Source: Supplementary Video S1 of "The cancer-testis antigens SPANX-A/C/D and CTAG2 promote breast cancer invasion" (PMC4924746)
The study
The authors use siRNAs to deplete genes normally biased towards expression in the testis, among them SPANX-A/C/D, in human SUM159T breast cancer cells (an invasive subpopulation of the SUM159 line), and test effects on cell shape, migration and invasion. They also deplete the nuclear lamina proteins Lamin A/C.

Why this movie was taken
To compare actin and protrusive behaviour in living cells after depletion. Three columns, labelled in the frames: control siRNA (left), SPANX-A/C/D siRNA (middle), Lamin A/C siRNA (right). Top row: LifeACT:GFP (green, F-actin) and H2B:mCherry (red, nuclei). Bottom row: the LifeACT:GFP signal of the same cells as a heat map with seven brightness thresholds, purple lowest and red strongest. Confocal microscope, 20x objective, 37°C. The legend states 3 min intervals over 1 h, but the file has only 13 frames, so the exact frame timing is unsure. No clock or scale bar is visible in the frames supplied.

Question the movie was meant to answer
How do F-actin signal and cell protrusions behave over time in each of the three conditions, and do they differ?

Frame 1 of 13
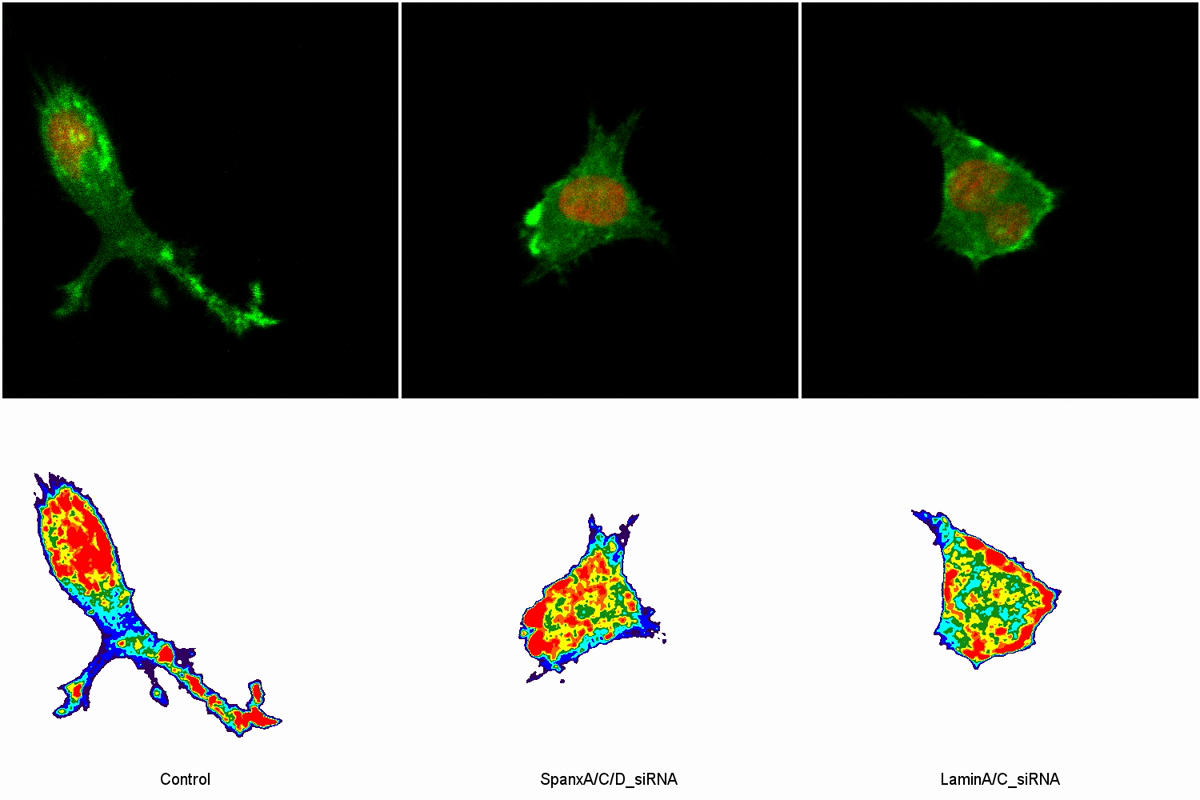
SUM159T breast cancer cells crawl by remodelling F-actin: polymerisation pushes the membrane out as protrusions, adhesions hold them, and myosin contraction pulls the body along. The nucleus is coupled to this actin through LINC complexes anchored in the lamina, which Lamin A/C stiffens, so losing a lamina protein could plausibly alter cell shape and force transmission. SPANX-A binds Lamin A/C and sits with it at the nuclear envelope in melanoma cells (PMC7878863), which gives a reason to deplete both here. The experiment asks whether depleting SPANX-A/C/D, normally testis-biased, changes protrusive behaviour, and whether Lamin A/C loss resembles it. LifeACT reports F-actin and H2B the chromatin.

At the start the control cell is strongly polarised. Its nucleus sits in a bulky body at one end, where the F-actin signal is high partly because the cell is thick, while a long branched process and shorter arms extend from the other. F-actin patches also line the thin long process and its tip, probably sites of active assembly. Fine spikes fringe the nuclear end, so one frame cannot say which end leads. The SPANX-depleted cell is compact, with short tapered extensions and dense F-actin patches on one flank, perhaps ruffles. The Lamin A/C-depleted cell is polygonal, with F-actin along its cortex and one short process; its chromatin forms two unequal bodies joined by a narrow, dimmer neck, suggesting two touching nuclei or one lobed nucleus. With one cell per condition, already different in shape, these contrasts cannot yet be assigned to the siRNAs.

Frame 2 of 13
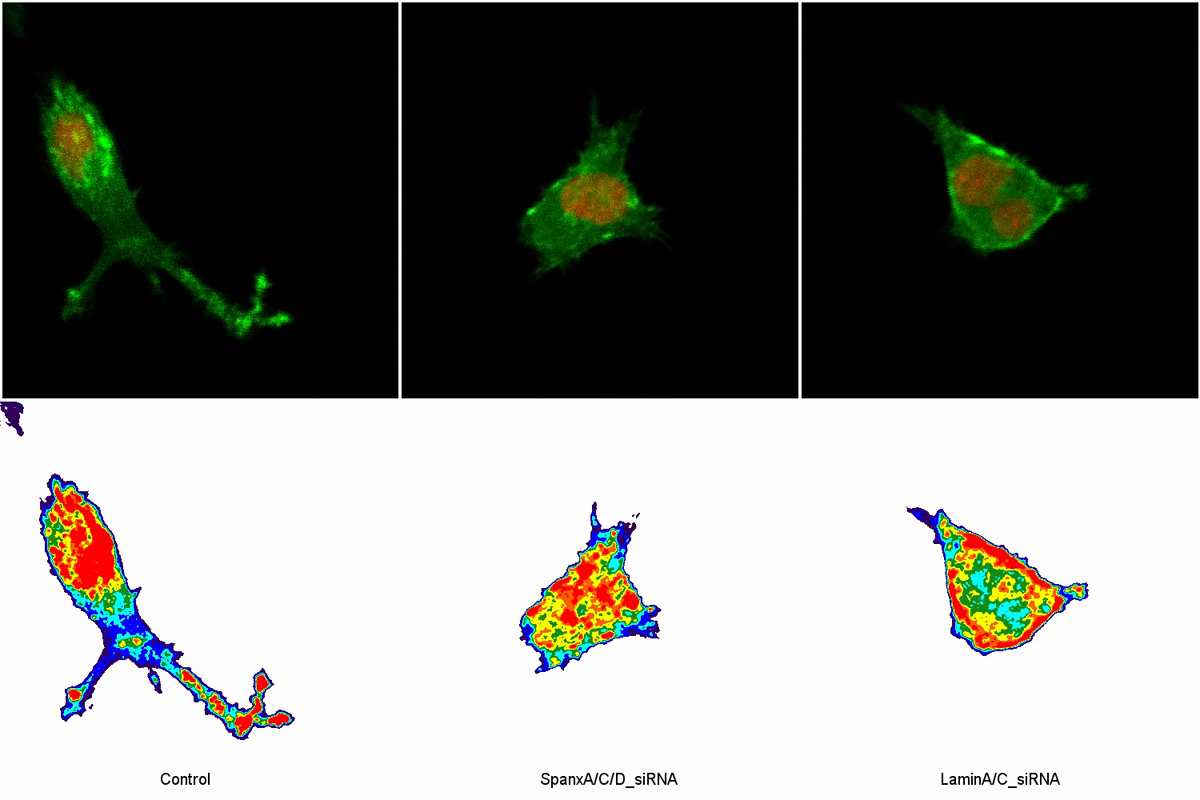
The control cell explores at the far end of its long process while its nuclear end rearranges without clearly moving. Both twigs of the forked tip have lengthened, with F-actin still concentrated in them, so assembly is probably extending them. At the nuclear end the fine spikes have shortened but a small F-actin-containing point has formed, and the margin is almost where it was; the nucleus has shifted by less than a tenth of its diameter. Retraction fibres at a rear or filopodia at a second active end would both fit, so the front is still open. The middle arm has shrunk, so protrusion is selective. A faint process of a neighbouring cell has come into view beyond the nuclear end.

The SPANX-depleted cell has lost its dense flank patches, as expected of short-lived ruffles that disassemble, while one thin extension has lengthened. Its protrusive machinery therefore still turns over.

The Lamin A/C-depleted cell has pushed out a new short, knobbed protrusion from one corner and drawn in its opposite lower edge, with cortical F-actin now more continuous, perhaps reflecting contractility. Its two chromatin bodies keep the same spacing and their narrow neck, so they still do not tell two nuclei from one lobed nucleus.

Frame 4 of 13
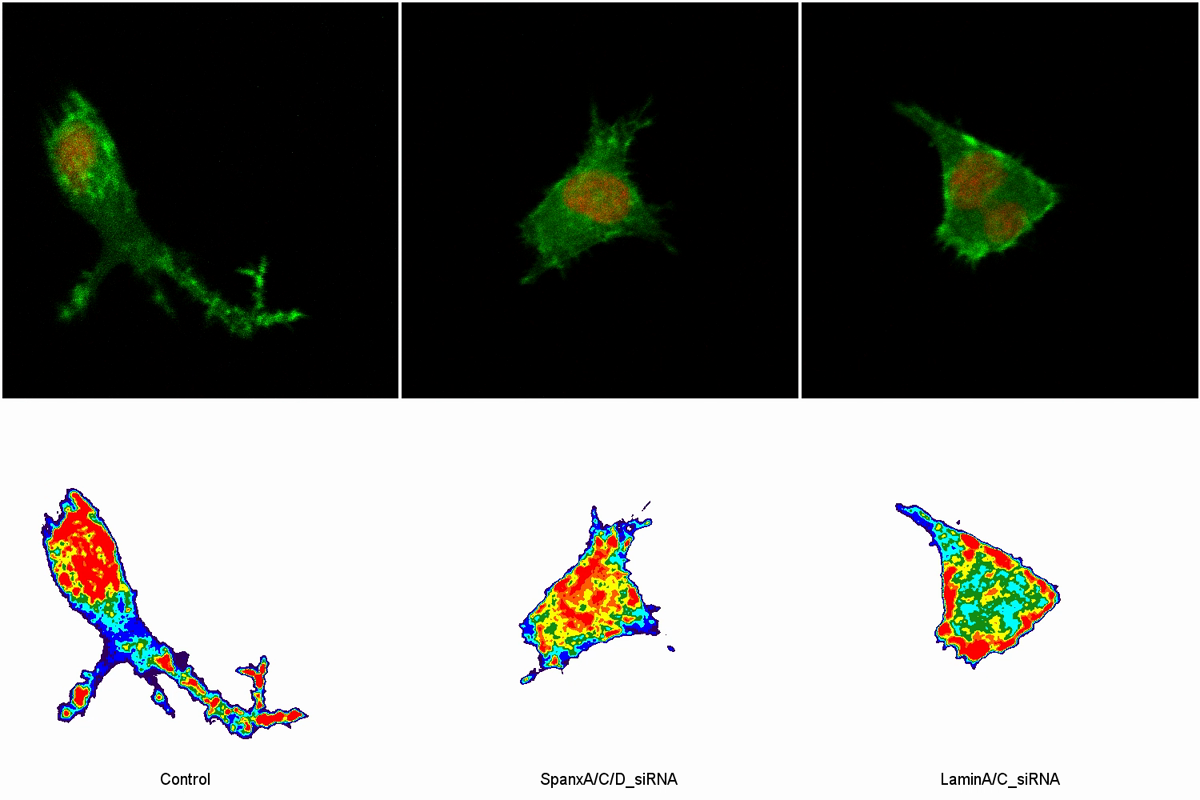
The control cell draws in its nuclear end while its opposite end branches. The nuclear margin has moved in and the nucleus has travelled about a quarter of its diameter toward the process, consistent with contraction or loss of adhesion there, although a short F-actin-rich point still marks that end. At the tip, one twig has lengthened; the other swelled with F-actin, then thinned and split, suggesting new assembly sites on an existing protrusion. The small middle arm has also lengthened, so protrusion is less selective than I suggested earlier. The neighbour came further into view while the nuclear end was blunt, then withdrew.

The SPANX-depleted cell first flared on the corner opposite its earlier ruffles, pushing out several F-actin-rich spikes that were largely drawn back, and then extended thin spikes from its upper and lower corners. Its nucleus and body barely move. It can still protrude, but without an obvious front; perhaps these spikes lack the adhesion or traction to pull the body, though the time is short.

The Lamin A/C-depleted cell has retracted its knobbed protrusion and switched activity to its lower edge, where F-actin gathered first at one corner and then along a spiky margin, probably through local actin assembly. Its upper process has lengthened too, so its protrusive sites are also changing.

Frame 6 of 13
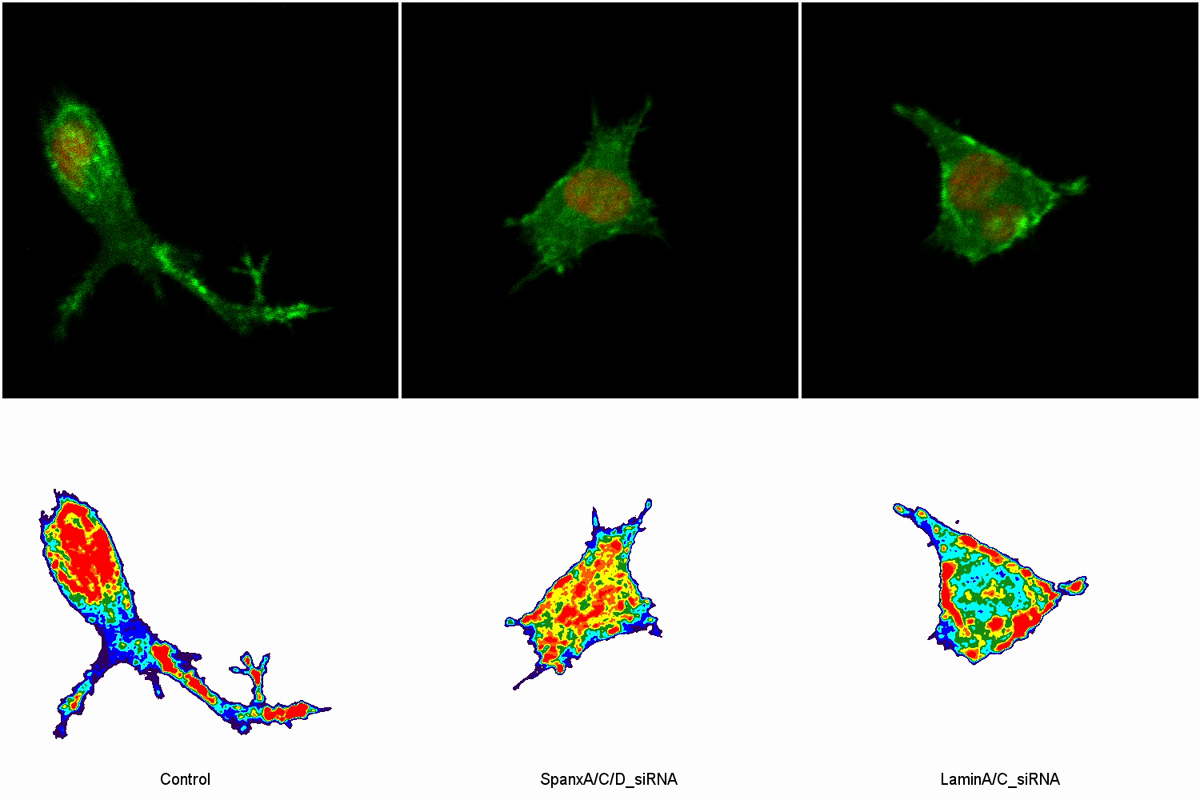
The control cell is advancing mainly at the far end of its long process. The outer twig grows into a tapered spike, the upright twig splits into short prongs, and F-actin gathers into streaks along the process, probably bundles that brace it or carry tension. The middle arm shortens as the lower arm lengthens and thins, so side branches are still provisional. The nuclear end pushed out a long F-actin-rich point while the neighbour's process was back in view, then withdrew it as the neighbour left. The nucleus made no further headway, so steady retraction of that end is too simple a picture.

The SPANX-depleted cell briefly gathers F-actin patches again on the flank that carried its first ruffles, then lengthens thin spikes at its upper and lower corners and adds a small one on that flank, while its opposite spikes shorten. Its nucleus again barely moves, so activity returns to old sites without moving the body.

The Lamin A/C-depleted cell keeps F-actin at the corner that bore its first knob, then extends a new knobbed protrusion there, while its lower edge loses spikes. This order fits local assembly driving the outgrowth. This cell still protrudes after Lamin A/C siRNA.

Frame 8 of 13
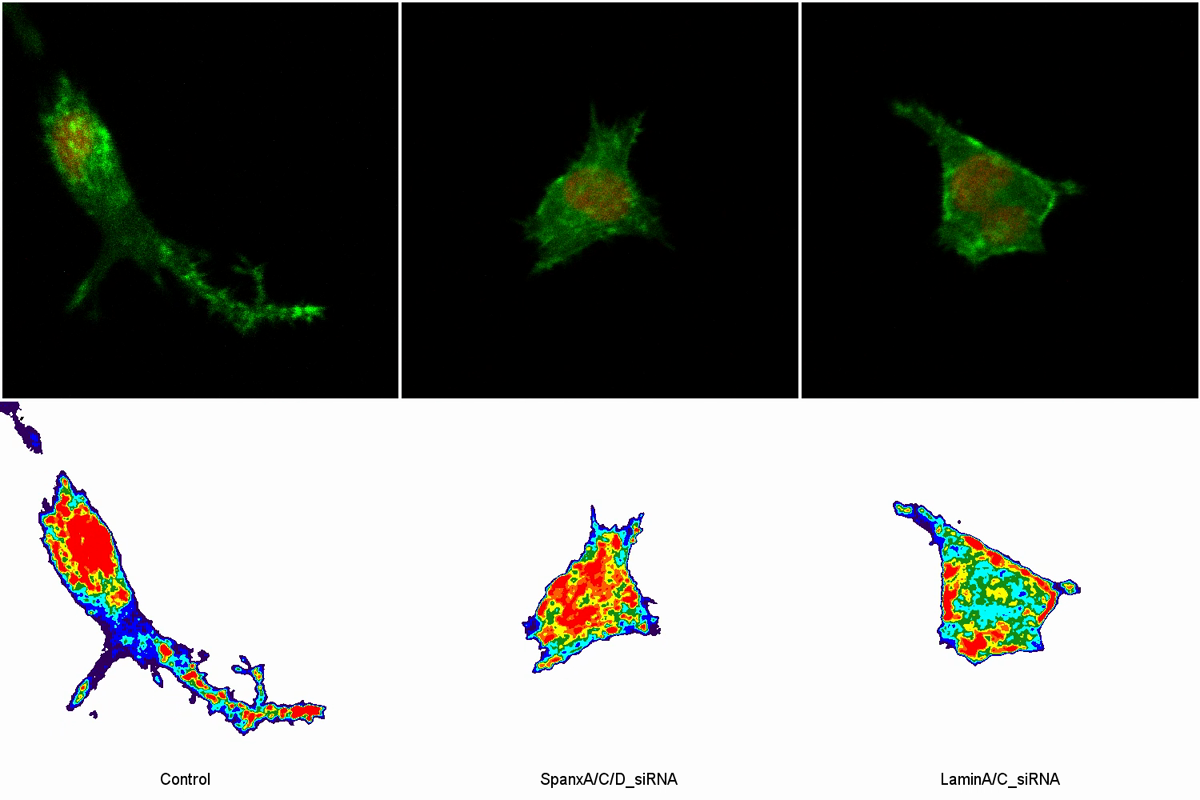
The control cell is now active at both ends. Its nuclear end pushes out an F-actin-rich point while the nucleus shifts back with it by about a third of its diameter, much further than the branching region moves, so the body is stretching that way rather than the whole cell sliding. The neighbour's process has re-entered nearby, as it had when the earlier point formed; a gap remains, so any attraction is a guess. That end is therefore not simply the rear. Along the long process, the F-actin streak moves outward, then breaks into small patches as short spikes appear on its sides, so it was no fixed brace. The tip spike blunts, the upright twig's prongs shrink and the lower arm thins, so advance there has paused.

The SPANX-depleted cell withdraws its long lower spike, shortens an upper one and broadens its lower corner. Its nucleus stays put, consistent with protrusion that does not move the body.

In the Lamin A/C-depleted cell, F-actin flares at the lower edge as a new corner projects, then fades while the corner persists. Assembly probably pushed it out and adhesion may hold it. The knobbed protrusion shortens.

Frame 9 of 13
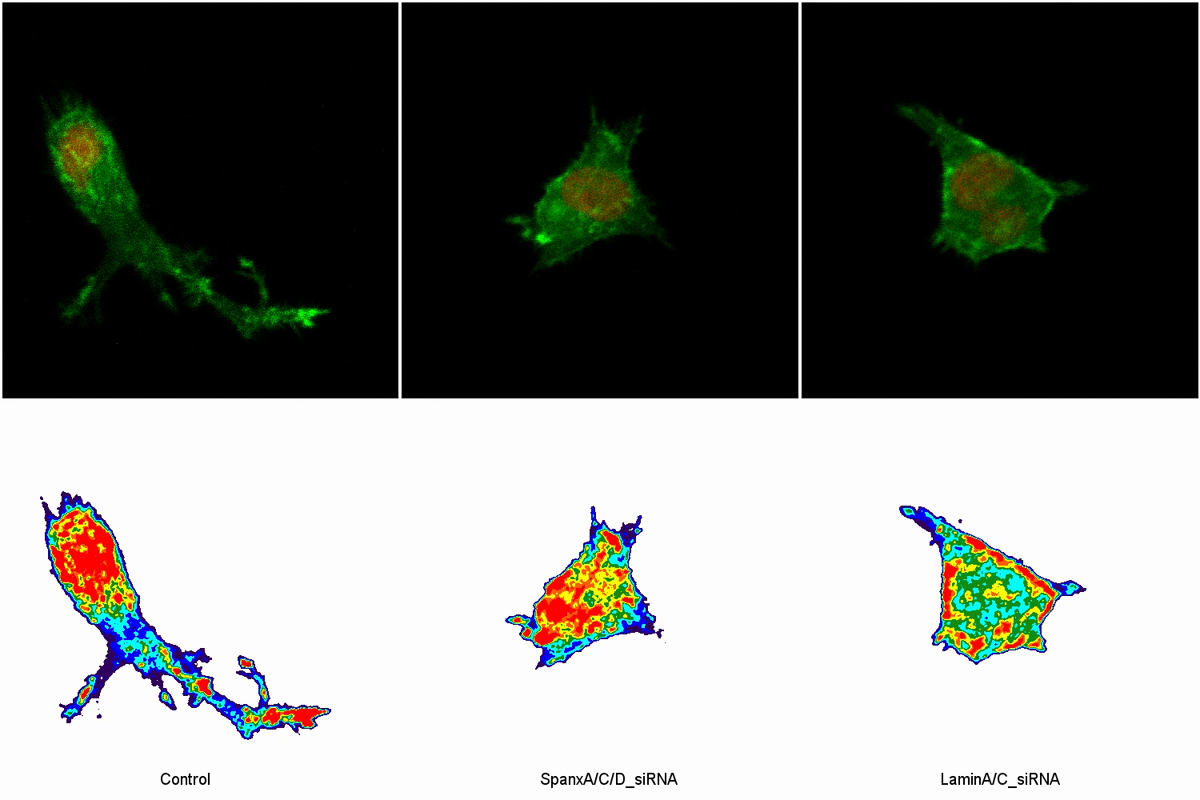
The control cell has drawn its nuclear end back in. The pointed protrusion there is gone, leaving a blunt margin fringed with fine spikes, probably retraction fibres and filopodia, and the nucleus has shifted toward the long process. Rear contraction, or loss of adhesion under tension, would explain this. The neighbour's process has left view too, but no contact was seen, so repulsion is only a guess. At the far end F-actin brightens and the tip sprouts small side spikes, while the middle arm lengthens and the lower arm's end broadens. The protrusion at both ends was therefore brief, and the long process again looks like the likelier front.

The SPANX-depleted cell pushes out a short, F-actin-rich protrusion from one flank, a burst of local assembly, yet its nucleus hardly moves.

The Lamin A/C-depleted cell loses F-actin from its lower edge but keeps the corners, which supports adhesion holding them. Its knobbed protrusion tapers and lengthens slightly, and its upper process shortens a little.

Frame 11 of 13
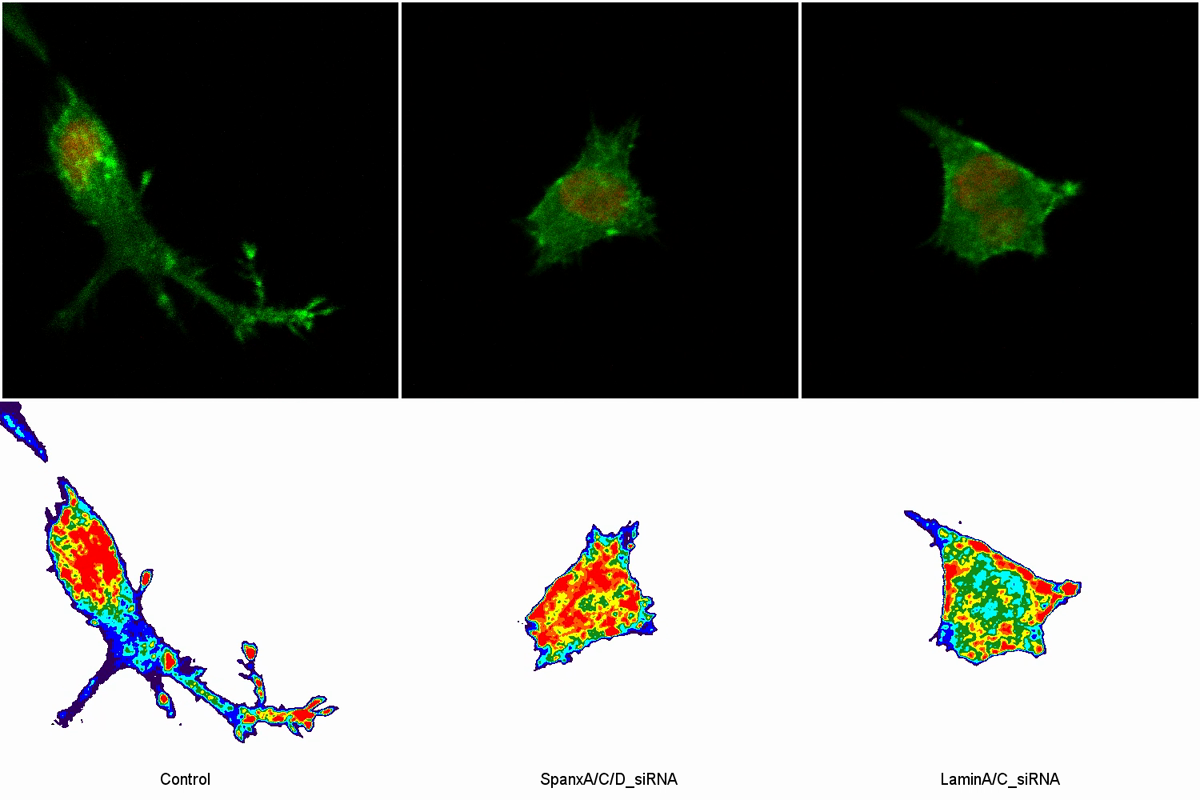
The control cell reactivates its nuclear end while still branching at the other. The blunt margin there sharpens into a point aimed at the neighbour's process, which re-entered view while that margin was still blunt. This is the third time a long point has formed with the neighbour in view, which makes a response to it worth testing, but a gap remains, the neighbour is often present without a point, and chance is possible. Nuclear-end protrusion is thus recurrent, not a brief exception: the ends compete without a settled front, and the nucleus ends close to where it was. A small spike on the body's flank grows into a stalk with an F-actin-rich knob, and the far tip splits into prongs, both probably through local assembly. The lower arm loses F-actin but persists, perhaps held by adhesion.

The SPANX-depleted cell withdraws its flank protrusion and shortens its upper spikes, becoming more compact, with only short spikes at its corners.

The Lamin A/C-depleted cell retracts its knobbed protrusion almost fully, then regrows it at the same corner with a dense F-actin tip, suggesting a site that stays primed for assembly.

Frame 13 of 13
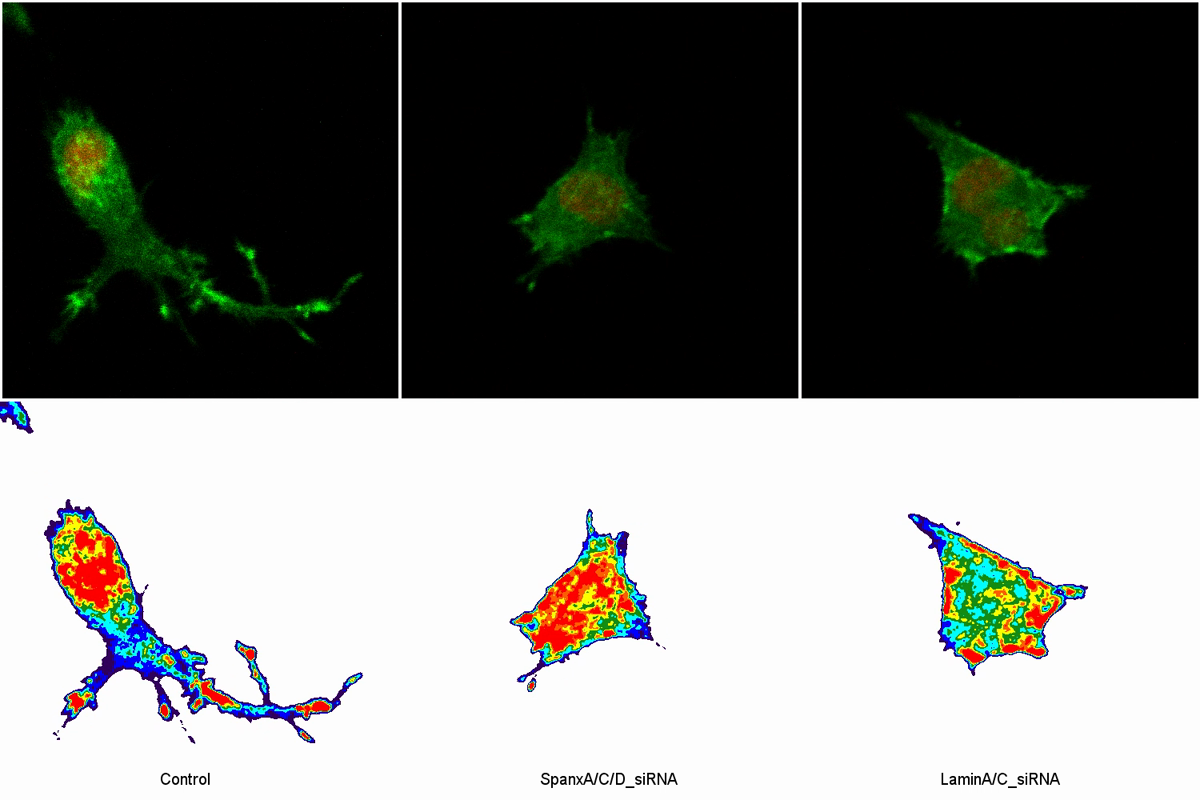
The control cell draws in its nuclear end again and keeps remodelling its arms. The point there collapses to a blunt, spiky margin and the nucleus moves about a quarter of its diameter toward the process as the neighbour's process withdraws; the neighbour then partly returns while the margin is still blunt. Points at this end have now been followed three times by joint withdrawal, which fits some response to the neighbour or a shared pull, though shared timing is not proof. The flank stalk loses its F-actin-rich knob and shrinks to a thin spike. The upright twig straightens into a single stalk, and the far tip's prongs give way to a single tapered spike, with a thin lower twig behind it. F-actin gathers at the base of the long process and in the lower arm, where side spikes sprout, suggesting local assembly.

The SPANX-depleted cell regrows thin spikes, including a lower one with an F-actin-rich tip, and a short, F-actin-rich protrusion on its recurrently active flank, its nucleus nearly still.

The Lamin A/C-depleted cell's knob loses its dense F-actin but lengthens, while F-actin returns to its lower corners.

Protrusions turn over in all three cells; only the control maintains long, branched arms. Since it began that way, one cell per condition cannot establish an siRNA effect.

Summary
Cancer cells such as SUM159T protrude by assembling F-actin, hold protrusions with adhesions and move the body by contraction. Here protrusions changed faster than nuclei moved. Times are frames, because the interval is uncertain.

The control cell kept a long process throughout. Its outer twig lengthened through frames 1-6, stalled and blunted around frame 8, and branched in frames 9-11 before ending as a tapered spike at frame 13. The nuclear end pushed out long points at frames 5, 8 and 11 and withdrew each by the next frame. The nucleus swung back and forth but ended about half its diameter nearer the process. The path from nuclear end to tip grew by roughly 15%, so the cell elongated more than it travelled.

The SPANX-depleted cell cycled short spikes around a nearly fixed nucleus, with F-actin flaring on one flank at frames 1, 5, 9 and 13. The Lamin A/C-depleted cell kept cortical F-actin, repeatedly extended a knob from one corner, and built lower corners. The depleted cells' nuclei each ended within a tenth of a nuclear diameter of their start.

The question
Partly answered. All three cells protrude and redistribute F-actin after siRNA, so protrusion was not abolished in either depleted cell. The patterns differ. The control maintains long branched arms, reaching two to three times further from its nucleus than the others (frames 1, 4, 13), and per length of outline it exchanges about 1.5 times as much area each frame. The SPANX-depleted cell stays compact with short, changing spikes (4, 9, 13). The Lamin A/C-depleted cell stays polygonal and is the only one whose F-actin is brighter at the rim than in the interior, by about 1.2 to 1.4 times (4, 8, 13).

The heat map cannot rank F-actin amounts: its thresholds follow each panel's own brightness. Underlying signal per cell area is similar in the three cells at frame 1. In the SPANX-depleted cell it then falls by about a quarter while the top heat-map class spreads. H2B dims too, so bleaching or focus may explain that fall. One cell per condition, already different at frame 1, cannot establish siRNA effects.

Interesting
First, depleted cells reuse protrusion sites. The SPANX-depleted cell's flank flares every four frames (1, 5, 9, 13), with smaller flares at the opposite corner in between (2-3, 7, 11), and the Lamin A/C-depleted cell regrows its knob at one corner (2, 6, 11). Persistent adhesions, local Rac signalling or alternating excitable actin assembly could do this. The recurrence is clear; a true rhythm is unsure from so few cycles. Image paxillin and a Rac biosensor with LifeACT for longer and faster.

Second, the Lamin A/C-depleted cell has two chromatin bodies throughout, one about 1.7 times the other in area, with a narrow, dimmer neck between them. They could be touching nuclei or one lobed nucleus. In ovarian epithelial cells, Lamin A/C siRNA caused nuclear protrusions and about a quarter to a third of mitoses to fail (PMC5120486), so a link to depletion is plausible, but the shape may precede it. Z-stacks with an envelope marker, and counts across many cells, would tell.

Third, each long point at the control's nuclear end (5, 8, 11) formed with a neighbour's process in view, and both had withdrawn one frame later (6, 9, 12). The neighbour was also in view without such a point at 2, 3, 7, 10 and 13, and no contact or bridging thread was seen. Signalling, a shared pull or chance could explain this; confidence in a cause is low. Compare isolated and paired cells, or ablate the neighbour.

